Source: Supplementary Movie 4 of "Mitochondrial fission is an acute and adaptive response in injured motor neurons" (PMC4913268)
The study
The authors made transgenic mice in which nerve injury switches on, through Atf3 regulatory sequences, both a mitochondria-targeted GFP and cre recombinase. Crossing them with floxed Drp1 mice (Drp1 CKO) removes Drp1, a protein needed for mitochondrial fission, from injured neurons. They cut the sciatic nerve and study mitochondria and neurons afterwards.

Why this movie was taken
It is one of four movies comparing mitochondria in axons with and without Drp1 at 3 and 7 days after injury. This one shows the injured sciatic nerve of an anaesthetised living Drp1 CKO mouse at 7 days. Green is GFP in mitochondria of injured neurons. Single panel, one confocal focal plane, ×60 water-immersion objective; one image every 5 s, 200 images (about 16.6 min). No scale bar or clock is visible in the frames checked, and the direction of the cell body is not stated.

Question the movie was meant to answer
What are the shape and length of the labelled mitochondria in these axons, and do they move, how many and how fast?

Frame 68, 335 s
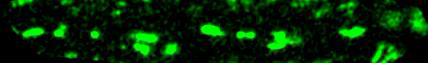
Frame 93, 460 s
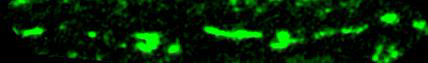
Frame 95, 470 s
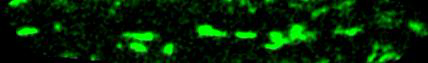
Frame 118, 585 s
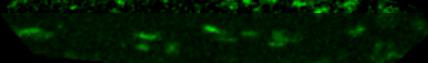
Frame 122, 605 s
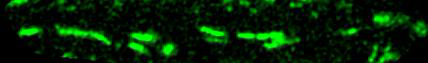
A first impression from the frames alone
A docked mitochondrion draws out into a thin, beaded extension that seems to part from it although Drp1 deletion is intended. Seen: with its far end held in place, the solitary mitochondrion extends a thin, beaded profile toward the clump by 425 s. A gap appears by 445-450 s, with a slender piece lined up between the clump's arm and the remaining rod at 450-460 s. By 510 s the solitary mitochondrion is a short rod again. Established: Drp1 is the main fission protein, and its loss is expected to favour long or beaded mitochondria with failed constrictions. Inference: motors may pull a tubule from a tethered mitochondrion and shed it without Drp1 or with residual Drp1. It could also be a nanotunnel-like link whose waist is too thin to see, or two overlapping mitochondria sliding apart.

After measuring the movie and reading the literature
A lingering mitochondrion parts from its parked neighbour
In one event, what looked like a parked mitochondrion stretching and shedding a piece, in a nerve fibre meant to lack the fission protein Drp1, is more likely a second, thin mitochondrion that had lain alongside it and then travelled on, although a true merger and division cannot be excluded.

The first reader saw a parked mitochondrion draw out a thin extension that seemed to break off, in an axon meant to lack Drp1. The picture is real, as one event in one axon. The rod, 27 px long at rest, reaches about 41 px at frames 82-89 with its far end fixed. From frame 90 a gap opens and a slender piece about 20 px long lies between rod and clump for about 25 s. It is not drift or a bad frame. 'Beaded' cannot be judged, and frames 77-81 are confused by a fast mitochondrion crossing the rod.

What decides between parting and dividing cannot be measured here. Matrix GFP in one plane does not distinguish two overlapping mitochondria from two that fused and later divided. The following is therefore a weighing.

The piece travels on. It reaches the clump's arm at frame 96, emerges beyond it at 103, lies below the next rod around 109 and below the far-left rod from about 123 to 144: six of six windows peak in leftward order, with signal staying at 14-21k. This makes a hidden link or a focal-plane gap unlikely, but a newly divided piece could travel equally well. Continuity through the clump is inferred.

The history favours a guest. At frames 11-26 the rod was only 17 px long. It lengthened at frames 22-25, and an object from the right was absorbed at frames 33-38. Signal scaled to reference organelles rose from about 35k to 57k and after the parting fell to 39k, then 35k, with length back to 17 px. A resident that gains and then loses a visitor predicts this; a resident giving away its own material predicts a net loss, which none of three references shows. Against this, unscaled signal does fall (42k to 25k), references disagree by up to about 30%, pixels are clipped, and the rod thins as it lengthens, as stretching would.

A fly-axon study shows regular fusion and division between moving and stationary mitochondria, and sets aside long overlaps it could not tell from simple overlap. Tension-driven thin-tubule fission is known in cultured cells and depends largely on DRP1. The source paper measures transport, stationary sites and Drp1 loss, which is nearly but not wholly complete (Fig. 3G), and does not describe this event in what I read. Its other movies gave no fair comparison.

Verdict: real observation; two mitochondria parting is most likely (about 68%); fusion followed by fission remains possible (about 20%).

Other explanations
1. Fusion then fission: the arriving mitochondrion merged with the resident and later divided from it, with residual Drp1 or without (about 20%). For: minutes-long association, reshaping and thinning, conserved signal; the paper classes a few percent of GFP-positive CKO neurons at 7 days as DRP1 'low' rather than undetectable (Fig. 3G). Against: nothing decisive; overlap is simpler. Untestable with matrix GFP alone.
2. Tubule drawn from a single resident and shed (about 8%). For: appearance at frames 82-93 with far end fixed. Against: size before equals size after, and visible arrivals.
3. Thin link still intact, or a focal-plane gap (about 3%). For: single plane. Against: the thin profile moves through 6 of 6 windows in order, to about 120 px further left.
4. Imaging artefact (about 1%). Against: persists about 30 s with static neighbours; the aberrant displayed frames (118, 159) lie outside.

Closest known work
Nearest, PMC4705540 (opened by passages): in Drosophila larval motor axons stationary mitochondria regularly fuse with and divide from moving ones (27 of 35 events); trajectory overlap may be very brief or very long, and long overlaps without identifiable exit or size change were excluded as indistinguishable from simple overlap. Same: a mover stays with a stationary organelle and leaves. Differs: fly, Drp1 not deleted, photobleaching used. Left as new: only that one such encounter occurs in an injured mouse axon intended to lack Drp1.
PMC10998583 (opened by passages): tension-driven thin-tubule fission in cultured cells, cut by DRP1 knockdown from 46.2 to 8.7 x10^-3 per min per um2. Same: appearance. Differs: force-driven, cell culture; here a pre-existing guest is more likely.
PMC3876979 (opened by passages): mouse saphenous nerve in vivo; fission of stationary mitochondria inferred, not directly seen.
PMC3359327, PMC8216566: search abstracts only, not opened.

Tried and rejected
- Drift or registration error: corrected; gap remains.
- General dimming as cause of the gap: references do not show it at frames 89-95.
- Frames 78-80 as extension: a fast mitochondrion is crossing.
- Signal conservation and onward travel as evidence for or against fission: rejected, both readings predict them.
- Piece edges at threshold 70 were unreliable near the clump; windowed 3-frame medians used instead.
- Control kymographs too crowded for a negative.

